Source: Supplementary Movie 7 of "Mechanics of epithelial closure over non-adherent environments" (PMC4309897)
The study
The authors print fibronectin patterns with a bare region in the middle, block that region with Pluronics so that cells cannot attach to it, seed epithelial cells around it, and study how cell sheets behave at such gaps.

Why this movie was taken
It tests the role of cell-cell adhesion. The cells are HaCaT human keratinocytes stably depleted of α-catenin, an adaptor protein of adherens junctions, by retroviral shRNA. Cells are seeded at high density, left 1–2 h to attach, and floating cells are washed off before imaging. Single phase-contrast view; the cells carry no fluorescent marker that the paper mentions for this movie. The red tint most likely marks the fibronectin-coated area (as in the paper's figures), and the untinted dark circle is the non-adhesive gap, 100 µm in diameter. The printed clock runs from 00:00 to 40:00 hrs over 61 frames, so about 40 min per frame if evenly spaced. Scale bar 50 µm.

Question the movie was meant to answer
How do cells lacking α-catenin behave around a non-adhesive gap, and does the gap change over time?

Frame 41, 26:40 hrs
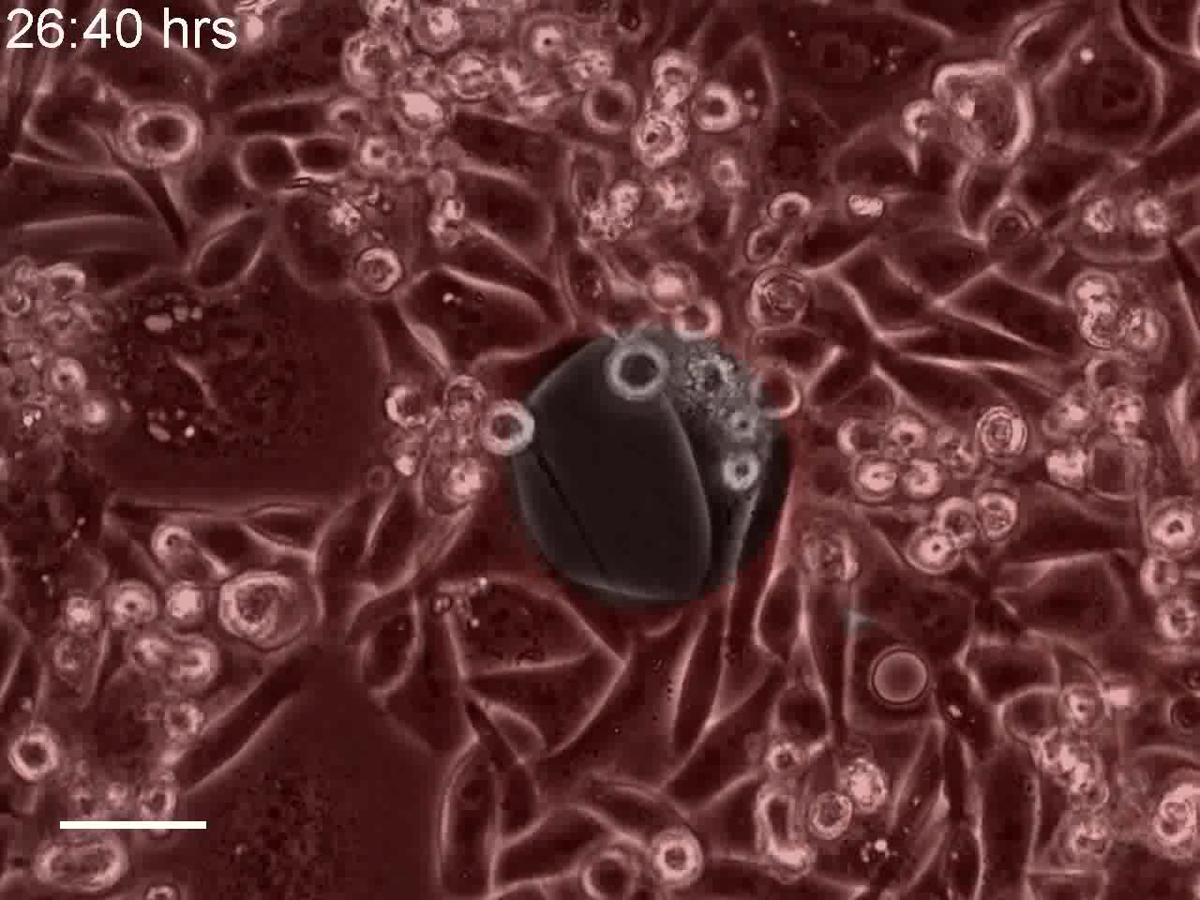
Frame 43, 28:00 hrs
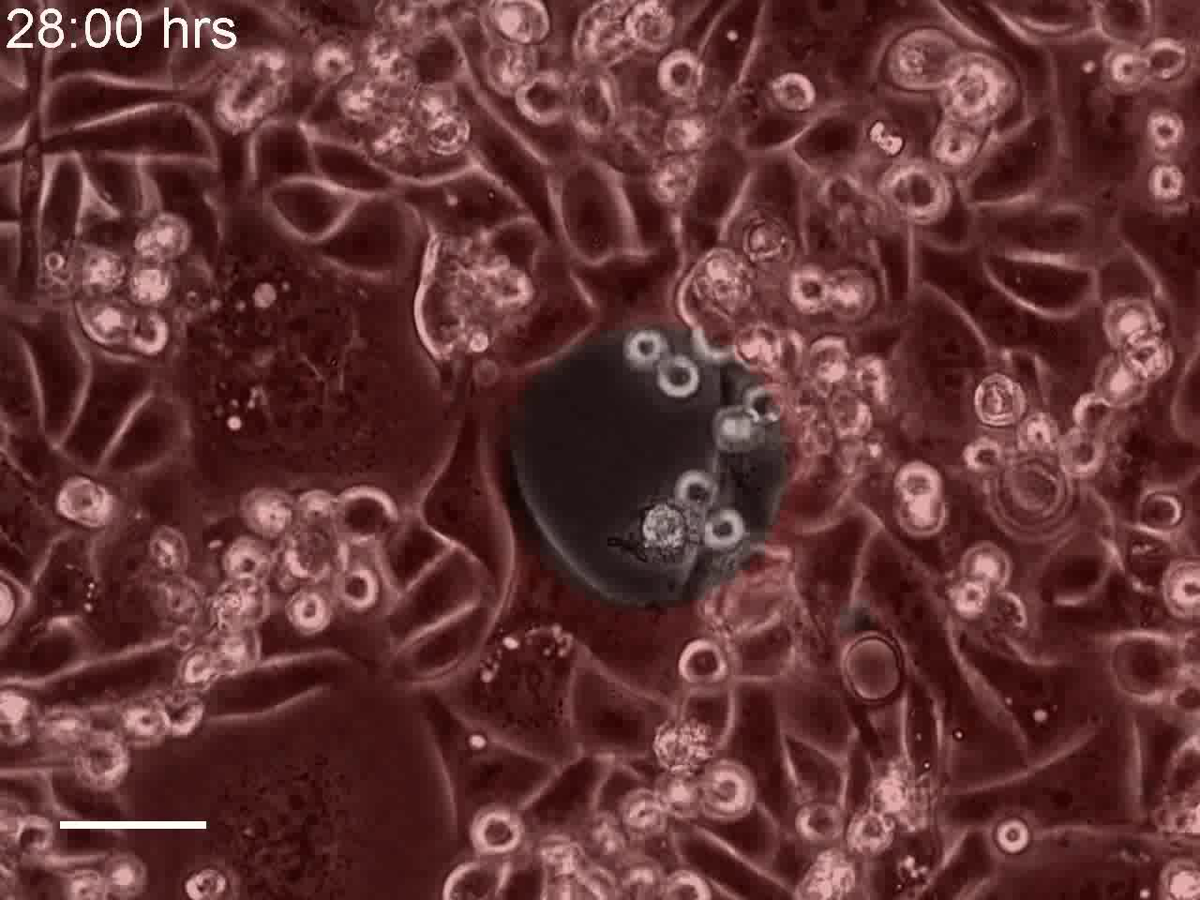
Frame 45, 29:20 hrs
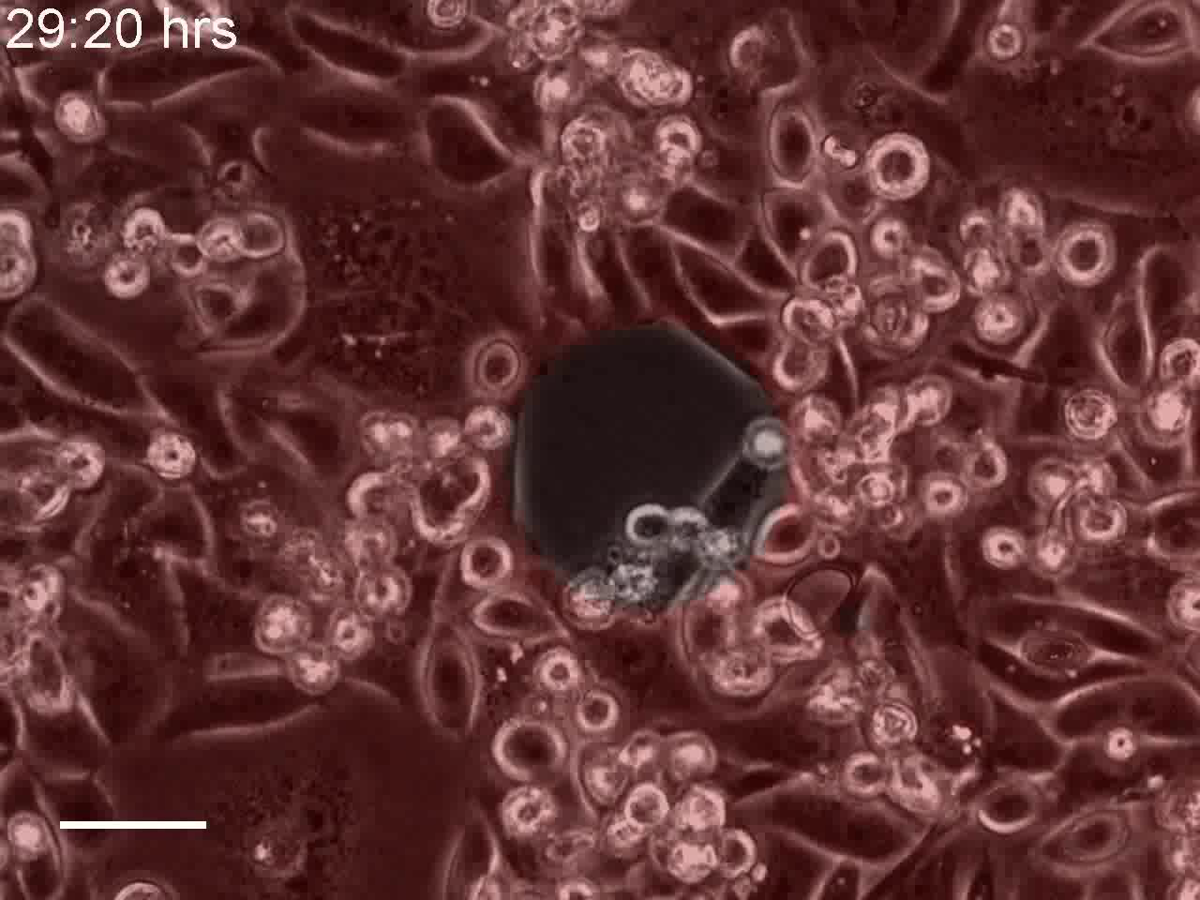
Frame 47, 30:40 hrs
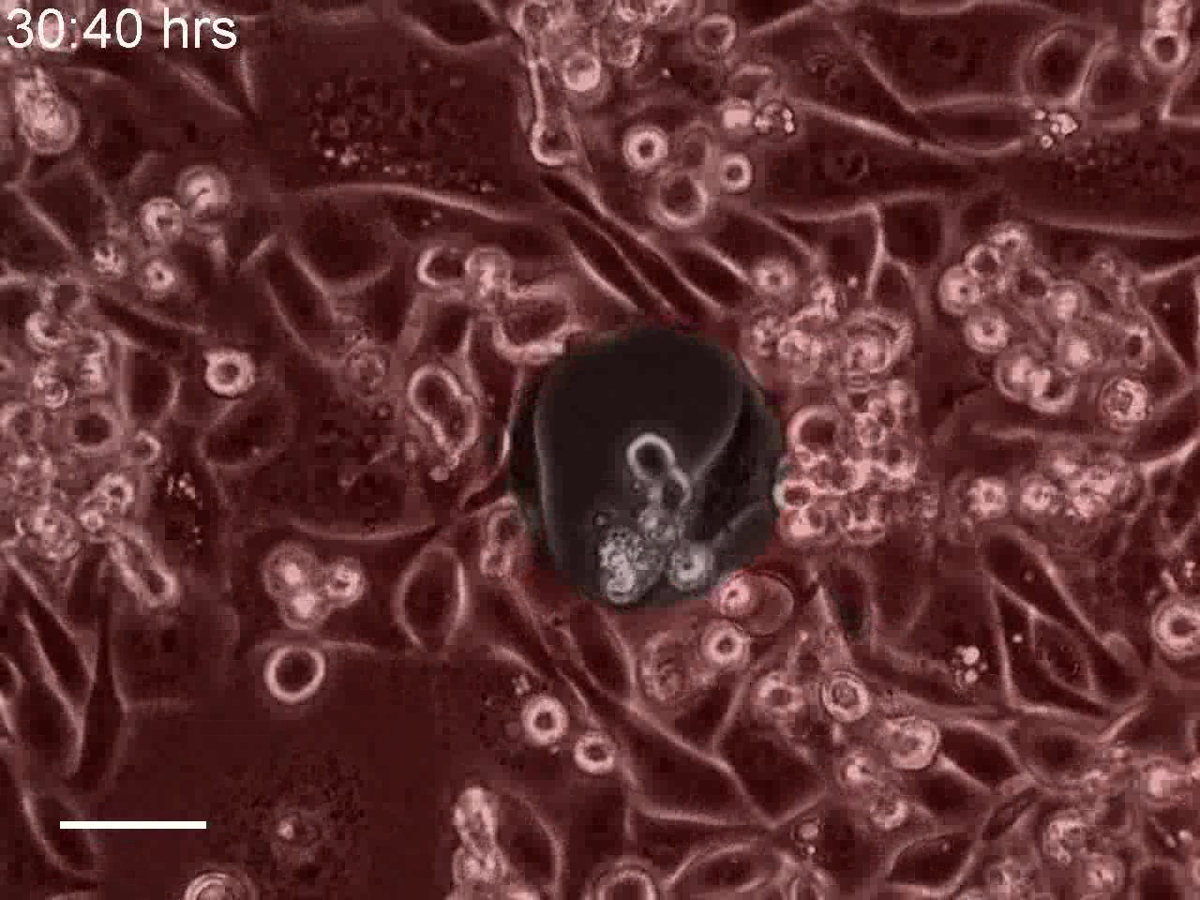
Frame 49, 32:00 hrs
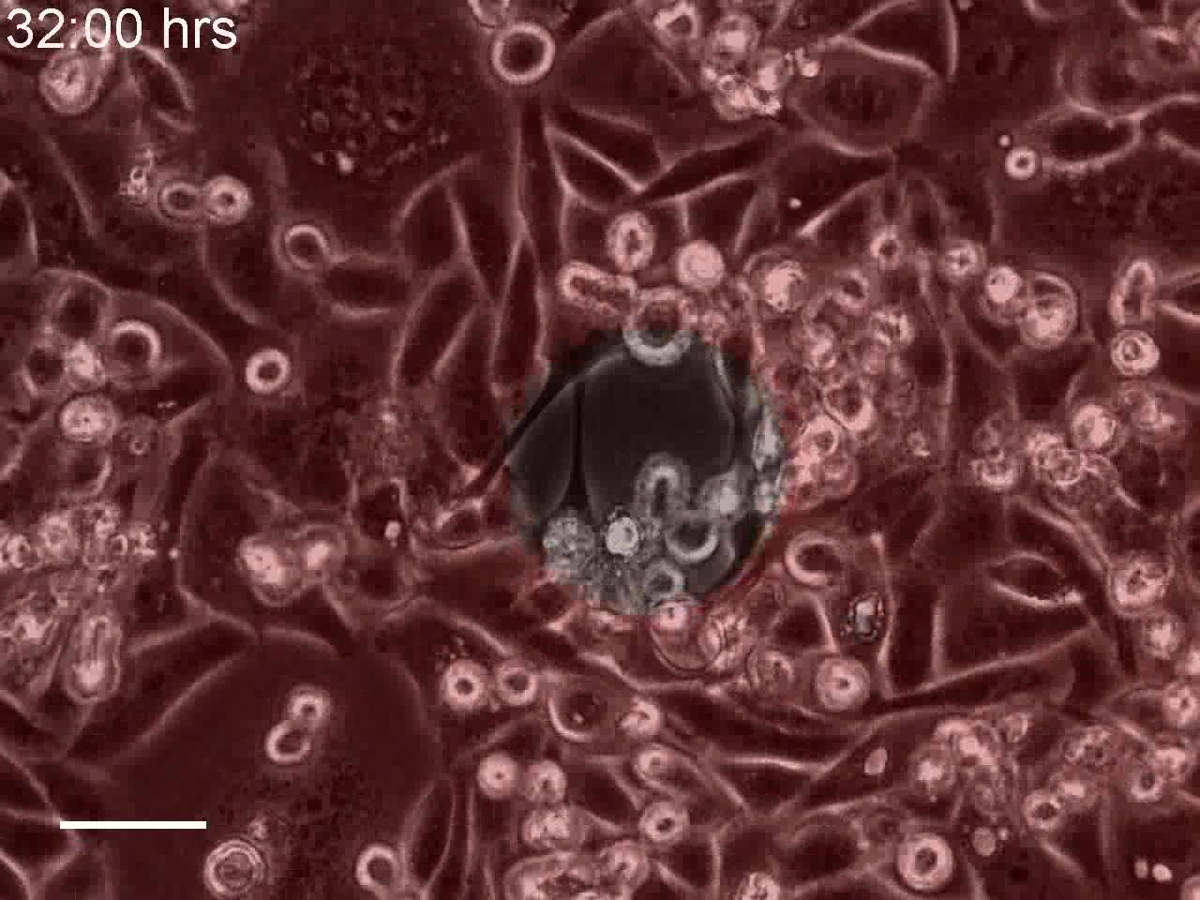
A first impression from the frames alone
A cluster of unspread cells appears to be carried down the gap, parked, then carried back up across it. Seen: round and granular cells overlie the upper right of the gap at 26:40, the lower centre by 28:00 and the lower rim at 29:20. They form a band across the lower gap at 32:40-33:20, lie near the centre at 34:00-35:20, in a column right of centre at 36:00, and at the upper rim at 36:40-37:20. Few remain over the interior by 38:00. They show no spreading on the blocked surface. The notes report single steps, but joined together these suggest a return trip across most of a 100 µm surface that the cells cannot grip. Inference: moving suspended bridges may act as carriers for loosely attached cells, making the gap a transport zone rather than just an obstacle. Exchange of individual cells between frames could mimic transport of one cluster.

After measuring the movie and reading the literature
Loose cells cross gap one way, return unproven
In one movie, a clump of about three rounded cells probably moved some 85 µm from the top to the bottom of a non-stick hole in two hours, but neither its supposed return nor what moved it can be established from pictures taken 40 minutes apart.

The claim needs three things: the same cells throughout, a bridge moving with them, and no movement without a bridge. The first is only partly met. The second was not seen. The third is contradicted by one case in another movie.

HaCaT keratinocytes without α-catenin form no cohesive rim; single cells stretch across the non-adhesive gap. Late in this movie, round and granular cells pile up and some lie over the gap. The first reader proposed one cluster carried down, parked and carried back.

The downward leg is probably real, as one clump in one movie. From 26:40 to 28:40 a granular cell and a touching pair go from upper right to lower rim, about 85 µm, with pair spacing held at 17-18 µm. Blind matching recovered 3 of 6 object-steps, one per transition, but only two ranked above all null frames, and whole-clump matching failed for the first two transitions. The clump lies beside a suspended cell whose visible edge hardly shifts at the start. Carriage along that cell is an inference; sideways sweeping is not supported.

The middle stage is accumulation, not parking. Bright material rises from 10-11% to 15-18% of the gap, further cells appear and the trio loses its geometry.

The return trip is unsupported. Only 2 of 7 steps match better than null, one of them sideways, and cells are at the upper rim before the central column goes. The matcher itself found only 8 of 14 known steps in a control, so exchange is not proven either. Suspended cells nearly cover the gap at 34:00-34:40 and later withdraw, though the pile itself hides void. Whole-field flow during the up leg is unlikely, on one outside reference that moved about 13 µm; the down leg has no such reference.

Other movies: 0 of 4 show a return trip. In desmoplakin-depleted cells one loose cell stays 12-15 µm from the measured void boundary for about 4 h, but is then left behind at 32-49 µm, and random gap points are no farther away in the early period. In MDCK one small round cell leaves the rim with no visible bridge, shifting alongside its neighbours. Control-shRNA and 200 µm samples show no crossing.

The paper reports stretched single cells and failed closure; Fig. 4a shows only endpoints. Cargo carriage by motile adherent cells is known in Dictyostelium. What remains is one unreported one-way passage of unknown cause.

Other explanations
A. One cluster makes the whole return trip on bridges: about 7%. For: sequence of positions. Against: 2 of 7 up-leg steps matched, one of them sideways; area grows; cells at the upper rim beforehand. The matcher's 8/14 sensitivity prevents outright exclusion.

B. Stage drift or whole-field flow as sole cause: about 7%. Against: gap fixed; one loose cell or pair outside moved only about 13 µm over frames 52-59. That reference covers the up leg only. No equivalent tracked reference exists for the down leg.

C. Motion without a bridge (rolling, tethers, local flow): about 30% as contributor. For: in MDCK frames 21-30, one small round cell leaves the rim by roughly 25-30 µm (by eye) and crosses to the right with no visible bridge, while the nearby cluster and debris shift the same way. Round cells project into clear void in frames 46-47.

D. Round cells crawl or bleb themselves: about 15%; untestable at 40 min.

E. Down leg is an exchange of look-alikes: about 20%. For: 3 of 6 object-steps missed and only 2 top-ranked at the right place. Against: conserved pair spacing, granular texture, one object recovered at each transition.

These overlap and do not sum to one.

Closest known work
PMC6364505 (opened), nearest: motile adherent Dictyostelium cells pick up and move passive cargo, alone or collectively. Same: possible carriage of passive objects by adherent motile cells. Differs: amoebae, inert particles, no suspended cells; and there carriage is demonstrated, here it is not.

PMC4309897 (opened, checks, source): same movie; stretched single cells reported, loose cells not discussed.

PMC11378474 (abstract opening only): extrusion under crowding, a possible source of round cells, not transport.

The source's earlier report of suspended keratinocyte bridges (its ref. 16) was not retrieved or read.

Left as new: one unreported one-way passage of a loose clump over a non-adhesive gap, cause unknown.

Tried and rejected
Whole-field rotation-tolerant matching: few unique matches. Local matching with a time-shuffled null: 4 of 16 steps above all nulls. Its positive control found only 8 of 14 steps, judged against another NCC track that is not fully independent. Single-object matching: 3 of 6 down-leg object-steps correct. Block-matching flow: unreliable, displacements near search scale. First bridge-edge readout caught round cells, replaced in a check. Two of three parked-cell trackers jumped and were discarded; the third is used from frame 52 only. Bright-material centroid includes edges and rim cells, so not used as a path. My earlier wording that the desmoplakin cell rides the edge to frame 60 is withdrawn: it is near the edge only to frame 37.

